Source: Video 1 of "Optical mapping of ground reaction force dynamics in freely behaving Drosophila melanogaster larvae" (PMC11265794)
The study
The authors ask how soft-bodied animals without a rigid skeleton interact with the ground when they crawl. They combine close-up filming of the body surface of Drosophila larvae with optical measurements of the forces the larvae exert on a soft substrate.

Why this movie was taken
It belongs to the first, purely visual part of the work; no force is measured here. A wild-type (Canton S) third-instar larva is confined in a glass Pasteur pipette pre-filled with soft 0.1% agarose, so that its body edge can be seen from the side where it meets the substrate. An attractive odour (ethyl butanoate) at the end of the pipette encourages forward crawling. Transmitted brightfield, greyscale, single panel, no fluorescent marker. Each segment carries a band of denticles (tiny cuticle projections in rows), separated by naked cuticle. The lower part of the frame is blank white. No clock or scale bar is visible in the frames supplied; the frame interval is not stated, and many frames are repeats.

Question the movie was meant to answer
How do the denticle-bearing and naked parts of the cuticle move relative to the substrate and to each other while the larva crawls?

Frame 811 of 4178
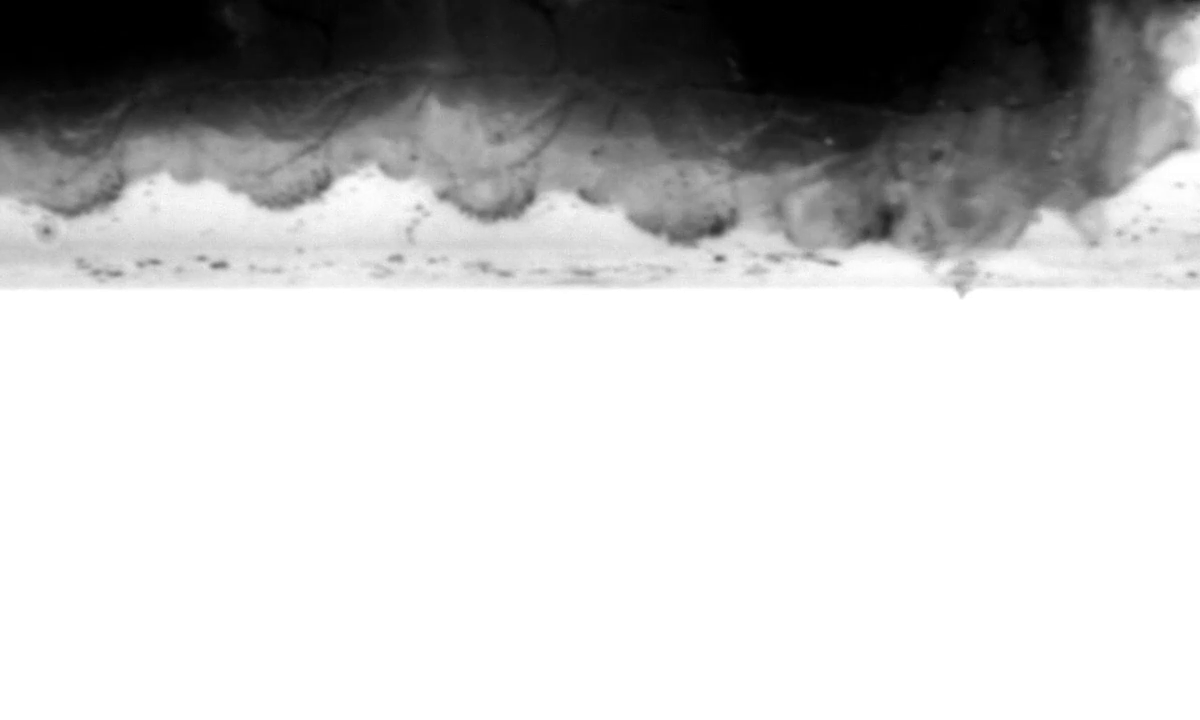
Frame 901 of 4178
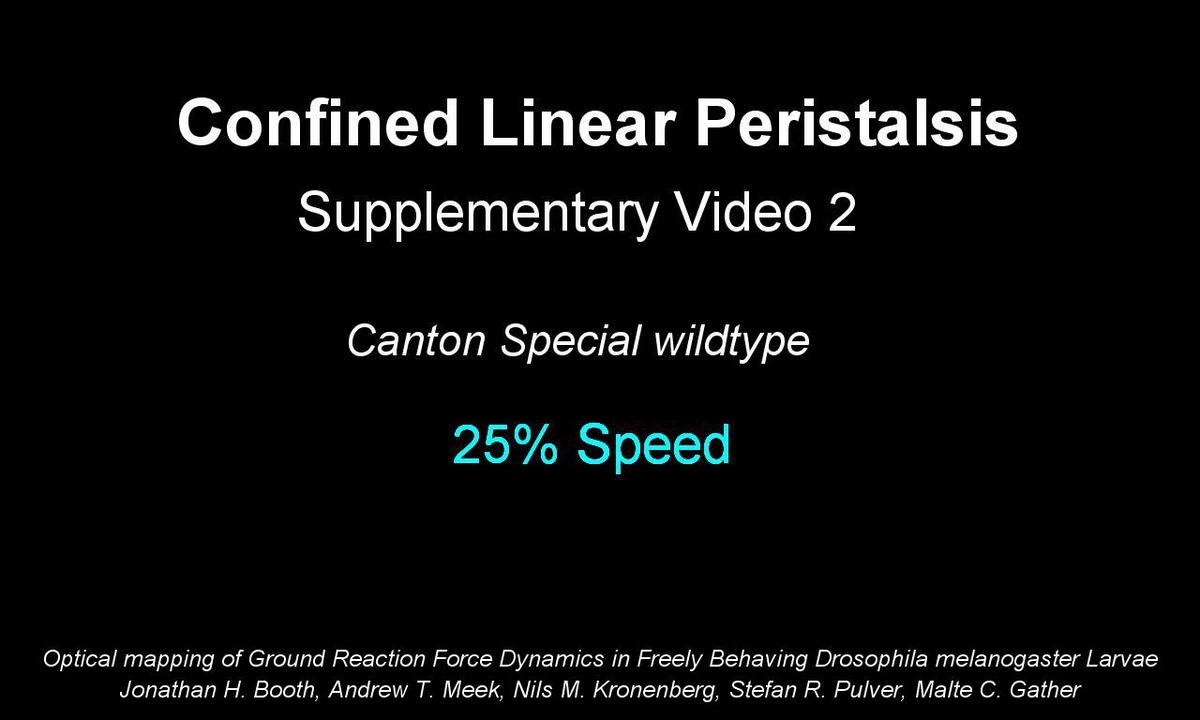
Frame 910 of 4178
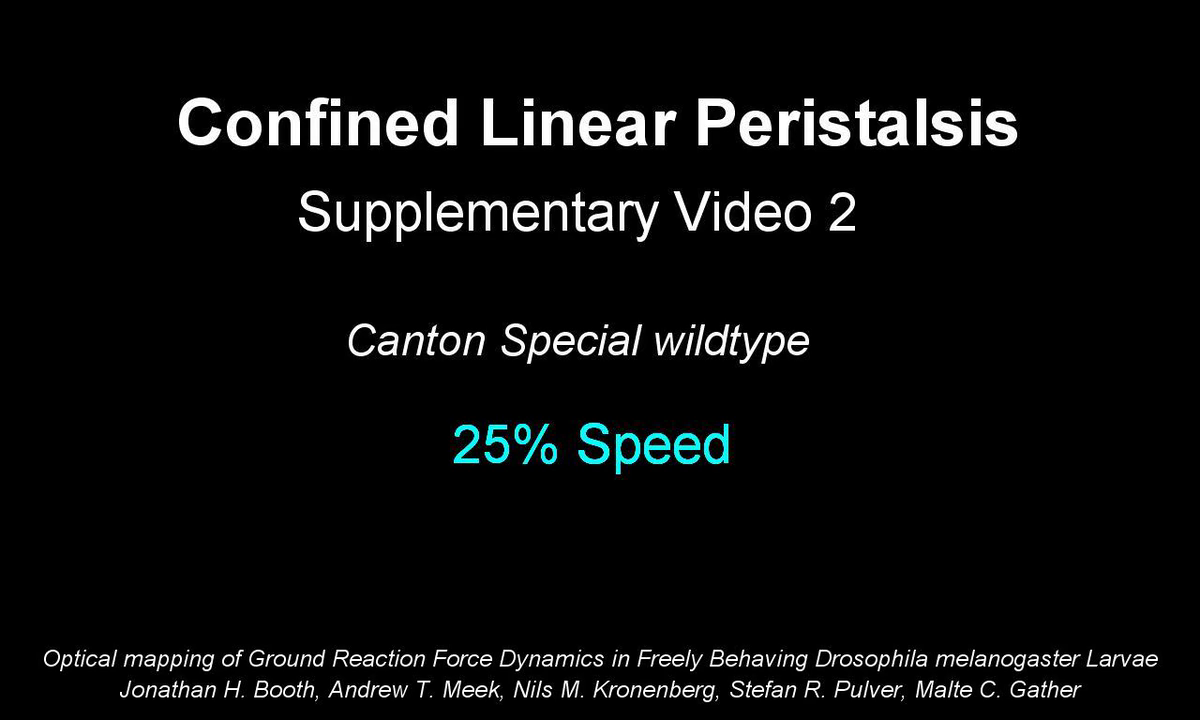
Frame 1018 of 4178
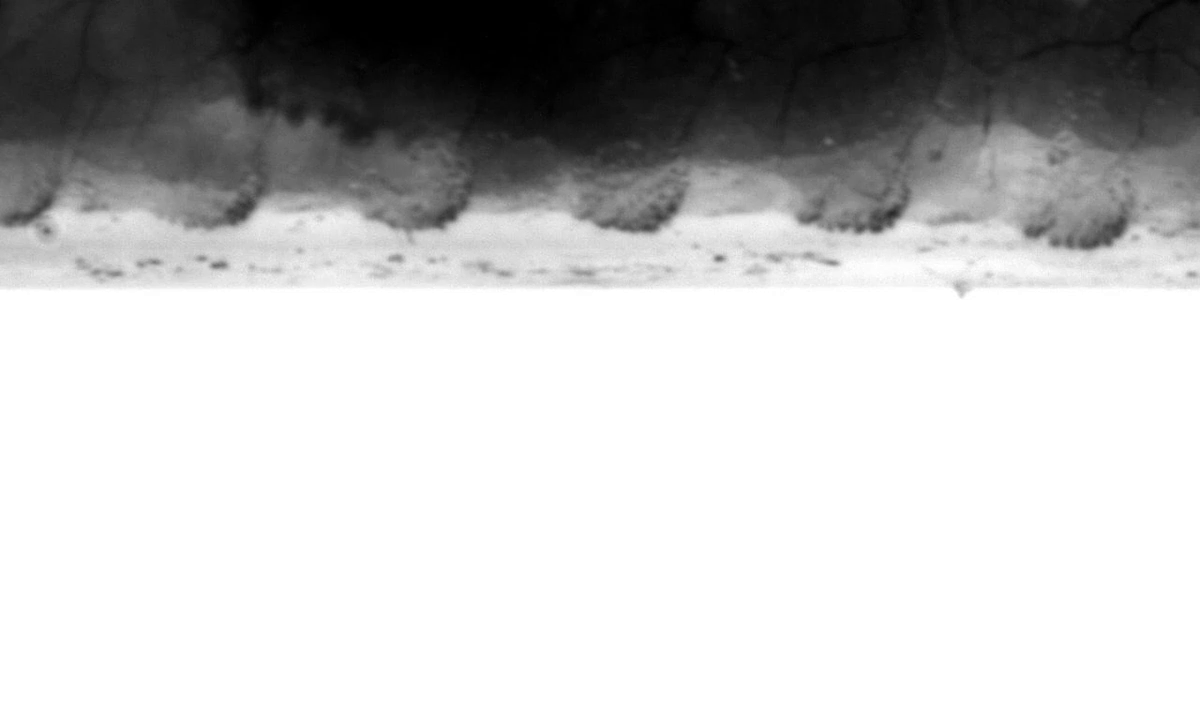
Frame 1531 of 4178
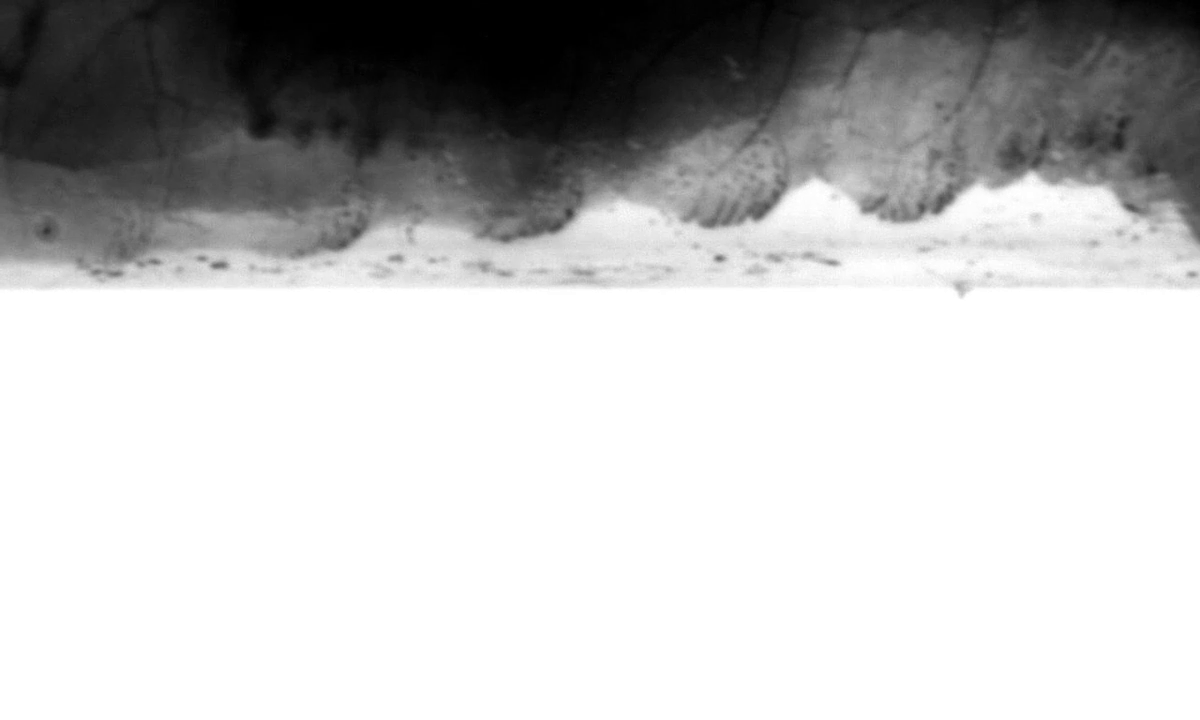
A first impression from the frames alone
The body see-saws before the wave: headward pads sink and their relief flattens while rearward pads rise. Seen: from near-level pads at 1161, the headward pads sink and naked cuticle beside them comes to lie almost level with them, so the row of separate feet looks closer to a continuous sole, while rearward pads rise and naked cuticle arches high. After the wave the pitch is reversed, with headward pads high and rearward pads low (349, 581, 4177). Inference: haemolymph displaced headward may inflate the segments ahead, adding naked cuticle to the contact area before they lift. Tilting of the whole body, or rolling so that the pads face away from the camera, could look the same.

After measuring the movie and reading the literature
Front of crawling maggot dips as wave starts
In one fly larva crawling in a glass tube, the front half dropped towards the wall before each of four crawling waves reached it, but it also dropped once without a wave, a true see-saw was clear in only one of the four, and the 'feet' were not shown to merge into one sole.

Three tests that the reader's idea needs cannot be run on this movie: the back of the animal is out of frame, no force or pressure was recorded with it, and there is only one larva. What follows is one animal and four waves.

A larva crawls by a contraction that runs from tail to head. The reader saw the front pads sink and the rear pads rise before the wave, with the feet merging towards a continuous sole, perhaps because fluid inflates the front.

The sinking is real. The front edge dropped before 4 of 4 waves, by 29, 55, 40 and 25 pixels, and rose as each wave passed. Body pitch moved head-down each time and was head-up after each wave. But the link is not exclusive: a 33-pixel drop at 3403-3473 had no wave directly after it. The see-saw is weaker still. The rear rose during the drop in only 1 of 4 waves, the one cited; in the other three it sank slightly. Where the tail is in view (2 waves), it was already swinging forward, so the drop belongs to wave initiation rather than preceding it.

Flattening was clear in 1 of 4 waves, slight in one, and absent in two. In the clear case a pad lost relief on its headward side and gained it on the tailward side, as tilting a fixed shape would do. One pad did lose mean relief in wave 4. The foremost pad looks level with its neighbouring cuticle, but it lies at the wall and beyond what my tracing can measure.

Why the front drops is untested. In waves 3 and 4 the visible side wall fell with the edge, which argues against a bulge of the underside alone. In waves 1 and 2 the wall fell less than the edge, though the body was also sliding and several tracks failed. Some swelling, or roll, therefore remains possible. Pads slid tailward before every wave, but waves 3 and 4 dropped with almost no sliding, so slip is not enough to explain it.

The loaded sole can be tested elsewhere. In force Video 3, in another animal on an open substrate, the gaps ahead of 2 of 2 waves mostly kept their resting level: 22 of 32 comparisons changed little, 6 fell and 4 rose. My sampling favoured separation. The paper's Fig 6b agrees.

The paper reports merging of pads with naked cuticle before headsweeps, and fluid moving into single pads. Slight inflation of other segments is a stated premise. What is left is a modest pitch shift in one loosely held larva. Full-height side views of several larvae would settle it.

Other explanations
1. Haemolymph displaced headward swells the front segments: about 25% as a main or joint cause. For: timing with tail contraction in 2 of 2 visible cases; PMC10075400 says other segments inflate slightly; wave 1 and 2 wall tracks leave room for some extension. Against: no ventral-only bulge in waves 3 and 4, no consistent loss of relief. Whole-girth swelling is untested.
2. Body roll: about 15% as a main cause, likely contributor in wave 1. For: the foremost denticle band is seen spread up the side in 1506-1625. Against: the wall descends in step in waves 3 and 4. Not measured separately.
3. Wall contact or tracing cap for the foremost pad, which sits at the debris line (y about 260-267): plausible for that pad only.
4. Continuous loaded sole ahead of a free forward wave: under 5%. Video 3 (display colour, blue minus red, more positive = more indented; wave fronts placed by eye): of 32 gap-by-window comparisons ahead of the front in 2 waves, 22 changed by less than 20, 6 fell by 20 or more, and 4 rose by 20 or more (72: 35 to 58; 137: 28 to 58; 154: 45 to 100; 93: 2 to 31). Bias to declare: for gaps I took the minimum within 5 px and for pads the maximum, which favours separation. Pads ahead of the front read 69-235, most above 115, the 69 being the last pad as the front neared. This is a different animal on an open flat substrate.

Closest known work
Nearest: PMC11265794 (source, opened). Same: pads merging with naked cuticle before an act, haemolymph moved into pads at swing initiation. Differs: headsweep not wave, single pads not the whole front, no pitch. 
PMC10075400 (opened, passages): contraction in one segment slightly inflates the others. Same mechanism as the reader's inference; differs: a robot design premise, no side view.
PMC9199175 (opened, passages): third-instar crawling kinematics, similar on agarose and in low friction; no vertical motion in passages read.
PMC6624193 (opened, one passage): volumetric imaging of crawling larvae; nothing on pitch seen.
PMC9958210 (listing only, not opened): slipping larvae.
LEFT AS NEW: only the description of a front drop and head-down pitch shift timed to the wave, in one larva.

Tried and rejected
First edge tracer failed on pale wall; replaced and checked by overlay. Full-speed section as replicate: rejected, same footage. See-saw as a feature of every stride: rejected, rear rise 1 of 4. Flattening as a general feature: rejected, clear in 1 of 4 and brief. Slip as sufficient cause: rejected by waves 3 and 4. Sole ahead of a forward wave: not seen in 2 of 2 waves of Video 3. My earlier '25 to 14' relief for the foremost pad was withdrawn: it compared one side with a mean of two. My earlier statement that pads in Video 3 stayed at 150-235 was corrected to 69-235. Dorsal-edge test for roll or swelling: impossible, out of frame. Video 2 has no height information.

